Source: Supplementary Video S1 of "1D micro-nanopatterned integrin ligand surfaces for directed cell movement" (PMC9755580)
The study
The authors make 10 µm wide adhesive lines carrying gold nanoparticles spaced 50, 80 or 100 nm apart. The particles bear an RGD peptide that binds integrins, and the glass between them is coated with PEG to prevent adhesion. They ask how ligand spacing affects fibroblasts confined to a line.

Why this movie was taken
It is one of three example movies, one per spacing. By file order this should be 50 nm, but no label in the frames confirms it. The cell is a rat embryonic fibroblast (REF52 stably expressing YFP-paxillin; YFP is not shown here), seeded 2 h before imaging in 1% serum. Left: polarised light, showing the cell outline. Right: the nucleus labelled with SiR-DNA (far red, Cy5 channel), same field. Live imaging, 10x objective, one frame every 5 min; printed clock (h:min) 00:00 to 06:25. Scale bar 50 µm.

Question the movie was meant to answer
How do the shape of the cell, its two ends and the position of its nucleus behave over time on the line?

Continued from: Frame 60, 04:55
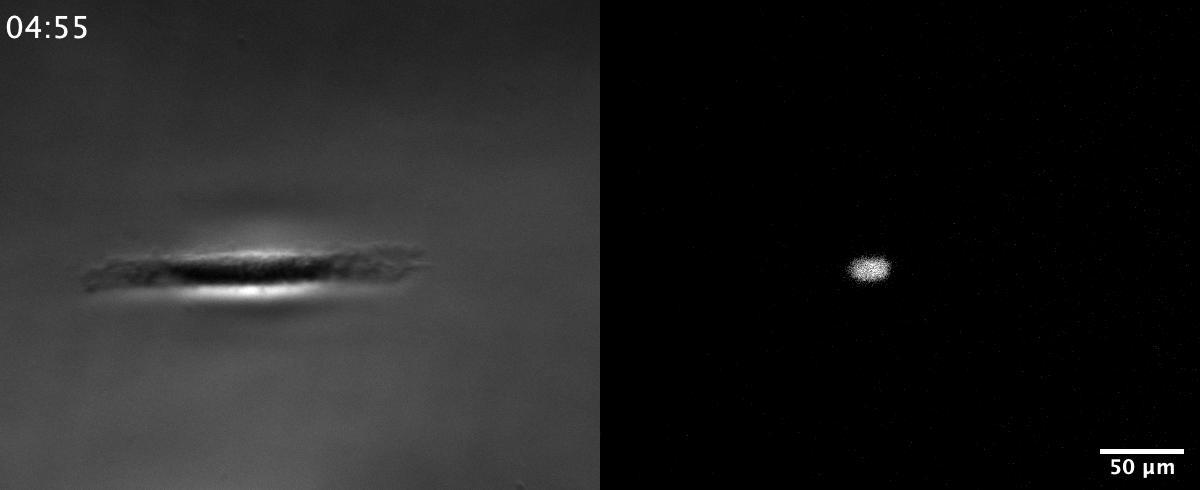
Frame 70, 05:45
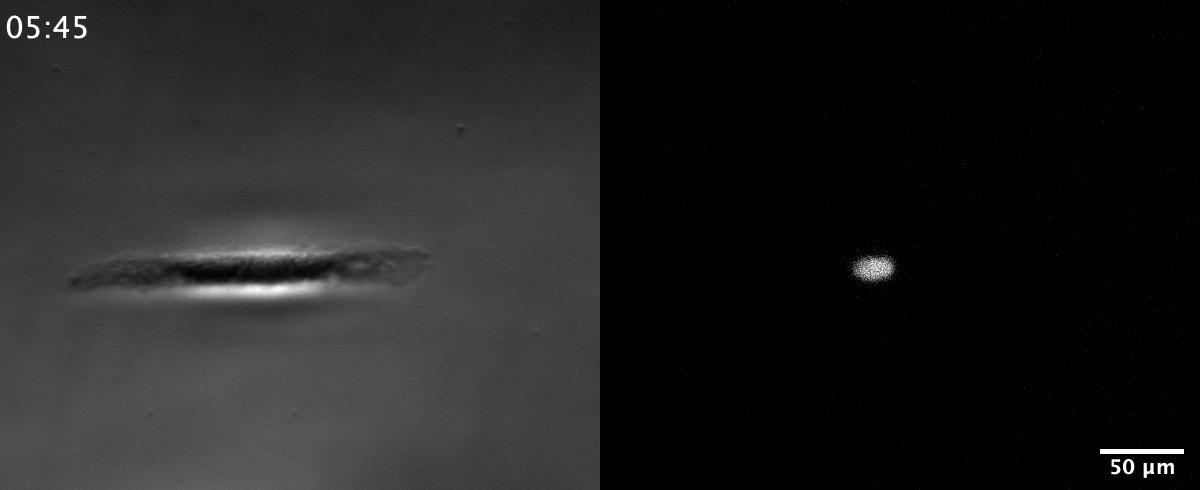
The fibroblast has resumed slow, one-sided extension: its left end creeps outward while the right end holds its ground. The left tip gains about 8 µm in 50 minutes, far slower than the earlier re-spreading, and narrows from a blunt edge to a pointed wedge along one side of the line. Actin protrusion there is probably only slightly outpacing retrograde flow and myosin pull, with adhesions concentrated along that edge. The right tip tapers to a point and extends 3–4 µm by 05:35, then blunts and gives this back by 05:45, so its turnover yields no net advance. Cell length rises to about 214 µm.

The nucleus stays still until about 05:20, then shifts only 2–3 µm right, opposite to the gaining end. It now lies about 122 µm from the left tip and 93 µm from the right, with its SiR-DNA shape unchanged. Its growing off-centre position therefore comes mainly from left-arm extension. The advancing end is not pulling the cell body along, so the cell is stretching between two anchored ends rather than migrating.

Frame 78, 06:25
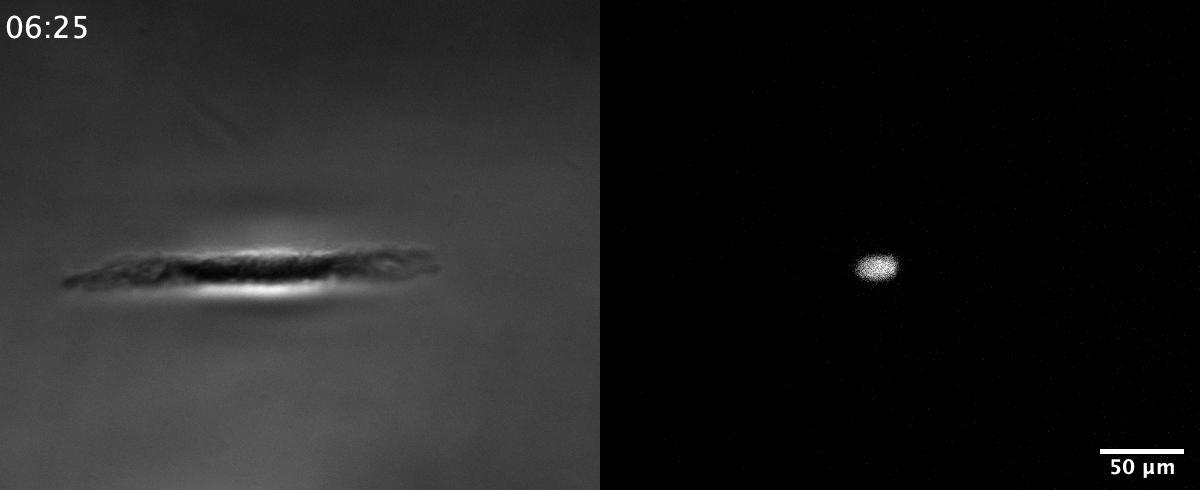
The fibroblast ends the movie still stretching slowly between two anchored ends, with protrusion slightly outpacing contraction at both. Cell length rises from about 214 to 224 µm, well beyond its starting 137 µm. The left tip creeps out about 4 µm, mostly by 06:05–06:10, blunting and then sharpening back to a point along one edge of the line. The right tip advances, gives that up by 06:10, then extends again to finish about 6 µm ahead. Local cycles of actin protrusion and adhesion turnover probably drive these changes, with neither end becoming a stable front.

The nucleus moves only about 2 µm right, and SiR-DNA shows it smooth and unchanged in shape, so forces on it remain nearly balanced. It has recovered only about half of the leftward displacement from the mitotic rounding. More than four hours after the plate there is still one cell with one nucleus, about as large as before, and its total SiR-DNA signal lies above the pre-mitotic level rather than at half. That fits mitosis ending without division, probably leaving a tetraploid cell, although dye uptake prevents reading DNA content from brightness. Over this movie, the cell spreads, rounds up for mitosis and re-spreads rather than sustaining directed migration.

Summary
The fibroblast holds its RGD line through integrin adhesions, probably pushing its ends outward by actin polymerisation against myosin contraction. PEG confines this contest to one axis. From 00:00 to 00:50 both ends advanced and the cell lengthened from about 137 to 158 µm around a nearly stationary nucleus. The right edge frayed at 01:05–01:10. By 01:35 that end had recoiled about 75 µm, and the cell rounded to about 45 µm by 01:55. Over the same 20 minutes SiR-DNA showed chromatin compacting, turning lobed and then lining up as a plate across the line, a sequence that strongly suggests mitosis. No sister chromatin or completed furrow appeared. From 02:00 the left end re-extended, by 02:20 both ends were re-spreading with bleb-like lobes on the right, and the cell reached about 200 µm by 03:20. The single nucleus widened again as its signal dimmed. Afterwards both ends remodelled around a slow balance, and the cell finished at about 224 µm with one nucleus, probably having left mitosis without dividing.

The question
Partly answered, for this one cell. Its shape passes from a symmetric spindle (00:00) through a one-sided collapse (01:35) and a sphere (01:55) to a longer spindle (04:05, 06:25). The ends behave independently: the right lets go abruptly at 01:35 yet later regains its old position, whereas the left finishes about 80 µm beyond its start. The nucleus moves roughly 50–55 µm left by 02:10–02:20, then drifts back, ending about 24 µm left of its start. The cell has therefore shifted and lengthened leftward without sustained migration, and most of the shift follows from rounding toward its last anchored end. The collapse is therefore poor evidence of weak adhesion. Without a confirmed spacing, and with one cell per condition, no effect of ligand spacing can be inferred.

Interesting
1. A plate at 01:50–01:55 was followed by one nucleus whose total SiR-DNA signal did not halve. Mitosis is well supported; exit without segregation is likely but not proven. Another cell of this study also rounded, formed a plate and re-spread with one visible nucleus, whereas a third, whose tail merely snapped back, kept a smooth, elongated nucleus. In human cell lines, illuminated SiR-DNA causes chromatin bridges that block segregation and cytokinesis (PMC10509460), so the dye is a suspect. Histone–FP and tubulin imaging in 3D without SiR-DNA, with DNA content measured afterwards, would test this.

2. Beaded residue marked the vacated track out to the old right tip, and from 02:40 the right sheet advanced along its rows, reaching just past the farthest beads by 03:20. Retraction fibres guide post-mitotic re-spreading in other cells (PMC7614879), but the same RGD line could suffice. Retracing is clear; guidance is a guess. Membrane and integrin labels, plus laser removal of the residue, would test it.

3. The nucleus drifted right from about 02:50 while the left end extended, later passing the cell's midpoint. Unequal actomyosin pull or microtubule positioning could cause this. The drift is clear, its cause uncertain. Traction measurements with local myosin inhibition, microtubule depolymerisation or LINC-complex disruption would distinguish these.

